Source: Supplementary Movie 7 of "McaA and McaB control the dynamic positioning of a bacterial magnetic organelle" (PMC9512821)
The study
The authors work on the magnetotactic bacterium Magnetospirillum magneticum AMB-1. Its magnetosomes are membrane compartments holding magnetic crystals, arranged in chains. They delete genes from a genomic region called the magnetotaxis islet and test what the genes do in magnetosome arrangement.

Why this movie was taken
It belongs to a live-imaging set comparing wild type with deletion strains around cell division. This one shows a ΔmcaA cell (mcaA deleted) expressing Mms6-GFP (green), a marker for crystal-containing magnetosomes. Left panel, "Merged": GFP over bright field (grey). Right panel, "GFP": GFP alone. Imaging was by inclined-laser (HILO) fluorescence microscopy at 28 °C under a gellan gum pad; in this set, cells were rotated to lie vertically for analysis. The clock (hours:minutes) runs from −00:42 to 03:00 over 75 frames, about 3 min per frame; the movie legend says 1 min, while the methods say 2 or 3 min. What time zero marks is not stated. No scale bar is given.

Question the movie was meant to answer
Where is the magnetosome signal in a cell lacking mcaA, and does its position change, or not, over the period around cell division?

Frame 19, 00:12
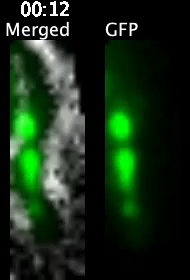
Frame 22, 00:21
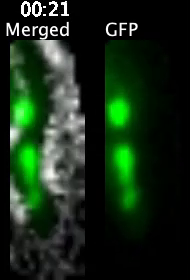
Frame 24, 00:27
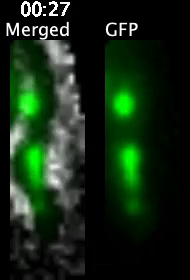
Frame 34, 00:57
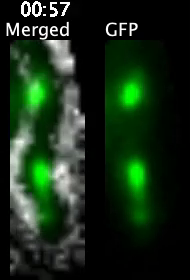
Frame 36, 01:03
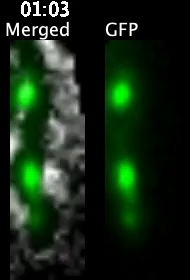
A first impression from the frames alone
Group separation decelerates and settles near half the cell length, more like positioning to a set point than simple release or growth. Seen in frames: read by eye from the sheets, the groups separate fast from about 00:12 to 00:57, more slowly to about 02:10, then stop or slip back slightly. Apart from the 00:21 step and short pauses, this looks like one decelerating curve. At the plateau the groups are about half a visible cell length apart, with the lower group near the middle of its half. Established: in MSR-1, MamK moves split chains toward future daughter centres, while wild-type AMB-1 chains stay static (PMC5059902, PMC5550748). Inference: the mutant may expose a latent centring activity whose pull weakens near the quarter position, which McaA-dependent chain spreading normally masks. Growth alone would not be expected to slow and stop while the cell lives.

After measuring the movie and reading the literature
Split magnetosome groups separate quickly, then slowly
In a magnetic bacterium lacking the gene mcaA, the two halves of the magnet chain move apart quickly for about an hour and then more slowly, stopping within the movie in one of the two cells measured; the source paper already prints the first cell's curve and explains it as movement to the middles of the daughter cells.

In wild-type AMB-1 the magnetosome chain hardly moves at division. Without McaA the magnetosomes sit in one block at midcell, and when the cell divides the block splits and the halves travel apart. The first reader saw this travel slow and stop and proposed a latent centring activity.

Two tests that proposal needs could not be run. No movie lacks MamK, and no cell shows both poles and a septum well enough to measure position. What pulls the groups, and whether their target is the daughter centre, are therefore untested here.

The slowing is seen. In Movie 7 the groups separate at 1.14 px/min at first, about 0.3-0.4 px/min from 1 to 2.4 h, then stop at 102-110 px. The late slip-back is small and reverses. Fast-then-slow separation holds in 3 of 3 independent mutant events: two ΔmcaA and one ΔMIS. One wild-type gap does not widen; it shrinks as the cells bend. One ΔmcaB cell separates only slightly.

The single relaxing curve fares worse. It is the best simple description in Movie 7, but two straight phases fit better in 2 of 3 events. Settling was seen in 1 of 2 ΔmcaA events, at about 2.3 h; the other was still separating after about 4 h. The ΔMIS cell levelled off at about 4 h. In the Movie 7 cell the lower group keeps a constant distance to its pole after about 45 min while the gap keeps widening. I first read that as growth, but the argument was circular, and a direct growth measure before the split found none and depended on threshold. The cause of the slow phase is open.

The long movies do not add independent cells for this event: Movie 10 contains the Movie 7 cell and Movie 9 the Movie 6 cell.

The result is already in the source paper, which prints this kymograph in Fig. 8c and says magnetosomes move to the daughter centres within about 1 h at about 20 nm/min and then stay; Fig. 9 adds only the model. In MSR-1 the same rise and fall of velocity, down to the ATPase-mutant level, was published in 2016, and a 2026 paper models McaAB loss as letting MamK push magnetosomes to midcell. What remains is a modest correction: in the Movie 7 cell about a quarter of the final gap came after 40-60 min, and a second ΔmcaA cell had not finished in 4 h.

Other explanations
1. Cell growth alone. Against: the early rate is 3-4 times the later one, pure growth fits worst in Movie 7 (BIC 283 vs 146), and 1 of 1 wild-type gap does not widen (its cells bend, so a weak control). Likelihood for the whole curve about 3%. Growth as cause of the slow phase: cannot tell; the pre-split measure found none.

2. One relaxation by a pull that weakens near the quarter position (first reader). For: 1 of 3 events, the Movie 7 cell. Against: 2 of 3, two-slope beats exponential in ΔMIS (BIC 352 vs 395) and in the second ΔmcaA event (199 vs 234). Likelihood as a literal law about 8%.

3. Passive release of magnetic or septal tension. Not tested directly; motion over tens of minutes to hours and the small separation in 1 of 1 ΔmcaB cell speak against it. Likelihood about 5%.

4. Artefact of saturation, fading, crop or tilt. A second rendering of the same recording gives the same curve, which excludes crop and display only, not tilt or stage effects. These cannot plausibly give a 70 px rise; they could give the slip-back. Likelihood for the trend about 1%.

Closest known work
Nearest: PMC9512821 (source, opened): same cell, same kymograph, same centring explanation. Left as new: the fit, and that about a quarter of this cell's final gap (76 to 102 px) comes after 40-60 min.

PMC5059902 (passages opened): MSR-1 chains move to midcell at 18.4±1.1 nm/min (n=87), finished after 61±4 min; velocity rises to 17.6 nm/min in 40 min, then falls to the level of the mamK D161A mutant (8.3 nm/min), read as final positioning. Same: fast then slow, with the MamK test missing here. Differs: species, single-chain speed.

PMC5550748 (passages opened): wild-type AMB-1 chains static; without MamK they diffuse. Same assay, no centring phase.

PMC13170167 (passages opened): 2026 model that without McaAB, MamK filaments push magnetosomes to midcell. No segregation kinetics in the passages read.

PMC6701925 (search result only): E. coli origins moving to quarter positions.

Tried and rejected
Independent midcell from the bright-field waist: too noisy. First Movie 10 tracking jumped to a neighbour and falsely showed a plateau at 63 px; corrected in a check. Automatic tracking of the second ΔmcaA event failed; redone around hand-read waypoints. Pre-split growth: threshold-dependent, no growth detected. Growth explanation of the slow phase: withdrawn as circular. Long movies as independent repeats: rejected. No absolute speeds: no scale given.

